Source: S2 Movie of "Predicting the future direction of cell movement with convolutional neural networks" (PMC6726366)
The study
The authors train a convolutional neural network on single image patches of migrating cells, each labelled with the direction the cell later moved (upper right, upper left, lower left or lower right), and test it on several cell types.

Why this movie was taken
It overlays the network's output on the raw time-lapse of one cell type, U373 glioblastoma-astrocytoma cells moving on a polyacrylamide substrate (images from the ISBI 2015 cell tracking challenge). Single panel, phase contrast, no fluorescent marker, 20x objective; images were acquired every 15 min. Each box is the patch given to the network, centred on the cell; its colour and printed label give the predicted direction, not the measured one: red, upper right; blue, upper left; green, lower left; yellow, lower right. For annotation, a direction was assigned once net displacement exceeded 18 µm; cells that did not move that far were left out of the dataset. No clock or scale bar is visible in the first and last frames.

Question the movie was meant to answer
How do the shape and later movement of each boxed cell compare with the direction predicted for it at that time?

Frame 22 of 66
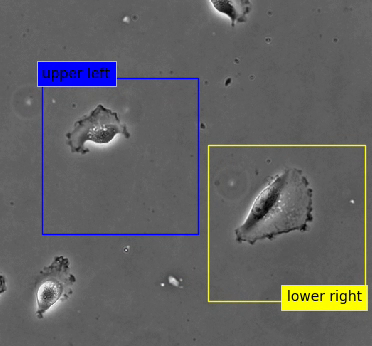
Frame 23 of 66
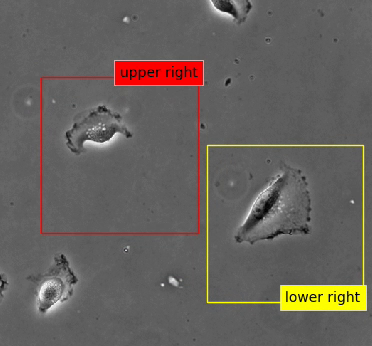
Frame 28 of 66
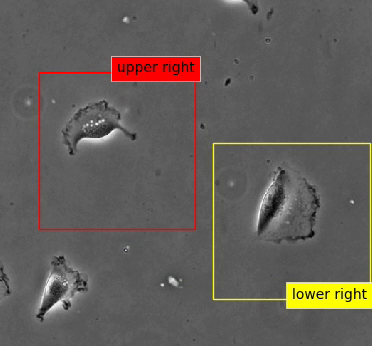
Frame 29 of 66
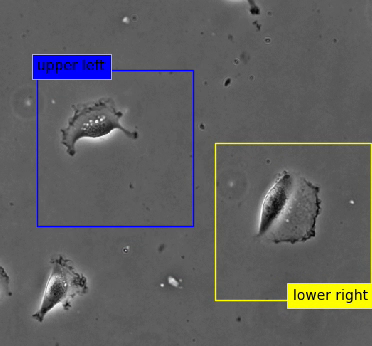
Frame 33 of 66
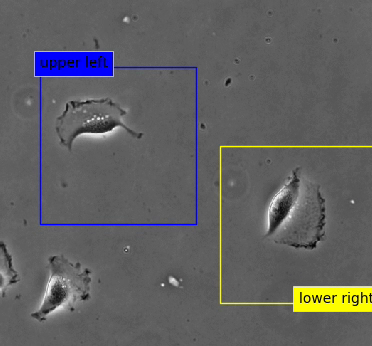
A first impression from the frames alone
Stalk foot creeps away from the body for hours, then the stalk straightens before release. The foot moves slowly outward against fixed specks on the gel while the body climbs, so stretching by the body alone does not explain it. Around 33-38 the foot bends outward like a hook; by about 41-42 the stalk is straight and then thins. This suggests a change from a tail that still protrudes to a passive, tensed tether, which the background does not explain. The movement is visible; the mechanical change is inferred.

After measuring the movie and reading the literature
Crawling cell's trailing foot creeps the other way
For about six hours the small foot on one trailing stalk of a crawling brain-tumour cell crept outward while the cell body moved elsewhere; the stalk bent, then straightened while the foot was still creeping, and finally snapped back.

First, what cannot be settled: the movie has no actin, adhesion or traction signal, so whether the foot is actively protruding, or the stalk tense, is inferred. The full sequence was seen in one stalk, 1 of 4 tail episodes examined in this movie.

As the left U373 cell climbs its gel, its right flank narrows to a stalk ending in a dark foot. Against fixed specks, the foot travels about 20 px, roughly 14 um, from frame 22 to 47, in all 12 ways of finding the tip. The body goes mostly up. Gel texture beside the foot does not jump at release, so gel relaxation is unlikely.

The hook is real: about 35 degrees at frames 34-38, 7-8 degrees at 43-44, straight by 45. Early on the foot moves horizontally while the stalk is drawn diagonally. The foot slows from 1.2 to about 0.3 px per frame during the hook.

The reader proposed that the stalk then becomes a passive tether. The timing is wrong for this stalk: creep returns to about 0.85 px per frame at frames 40-45, including 43-45 when it is nearly straight. At 45-48 sideways motion stops but the foot still goes down 0.20-0.35 px per frame, so even a late stall is not shown. The stalk narrows before or during straightening, not after.

Of the other three episodes in the movie, one is clear: the other boxed cell extends a rear stalk by 25-30 px in an hour, opposite to its travel, then withdraws it. Two are weaker: the top cell's spreading tail foot, by eye, and a second stalk on the same cell, 0.27 +/- 0.09 px per frame with reversals. In S1 the one 3T3 foot measured goes toward its body; in S3 no outward creep was seen by eye. Those movies are short and on glass, so they do not test the gel.

The best account is a residual protrusion competing with the main front until pulled off. Competing lamellipodia are already described (PMC7153896), and arms that stretch and snap are modelled (PMC12757058). The source paper's text passages and all its figures of results do not report or plot the foot. What remains new is a timing pattern from a single stalk. A faster movie with traction and adhesion imaging would test it.

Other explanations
(a) Drift or tip-finding error: under 1%; 20 px net in all 12 settings against sub-pixel typical speck jitter.
(b) Gel relaxation as traction falls: about 2%; no texture shift at release. The bright speck nearest the foot could not be used, and texture between f22 and f47 was not tested.
(c) Foot fixed and only the body moving: excluded.
(d) Trailing adhesion sliding passively: about 4%; it should slide toward the body, as the 3T3 foot does.
(e) Cytoplasm pushed into the stalk, or a bent shaft under compression, without local actin growth: about 15%, untested; continued creep when nearly straight argues against compression.
(f) A real passive phase just before release (f45-48): cannot tell; four time points, x flat but y still outward at 0.20-0.35 px/frame. About 25%; this would be a late phase of the leading explanation, not a competitor to it.

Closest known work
Nearest: PMC7153896 (opened by passages), which says that mesenchymal cells generally redirect lamellipodia or 'exhibit several competing lamellipodia'. Same: protrusion at more than one place. Differs: cells confined on microlanes that reverse; no creeping tail foot in the passages read.
PMC12757058 (opened by passages): protrusive arms compete against cell elasticity and a cell snaps shorter after losing grip. Same: competition, stretch, sudden release. Differs: macrophages and HUVECs on hexagonal networks.
PMC7380942 (opened by passages): Rho/Rac waves and tail retraction; ROCK inhibition leaves several lamellipodia and an unretracted tail. Differs: molecular, another cell line.
PMC4800394 (opened): one Methods passage returned, nothing relevant. PMC10881163: title and abstract only.
Left as new: only this stalk's timing, with creep slowing during the hook and resuming as it straightens. Not found in about ten keyword searches, several of which returned irrelevant papers.

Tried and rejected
First tip segmentation failed. Whole-stalk tracing ran into the body, so its late chord and curvature values were discarded; the distal 18-px trace replaced it (f36 failed). The near speck was dropped as a gel marker. My earlier '45-min stall' is withdrawn: y motion continues at f45-48. Second-stalk tracking is non-monotonic. Top-cell tip tracking jumps to the leading edge at several frames, so it is reported by eye. The S1 foot track after f8 is unreliable. S3 tails were not measured. Two searches, on trailing adhesions and stick-slip, returned irrelevant papers.

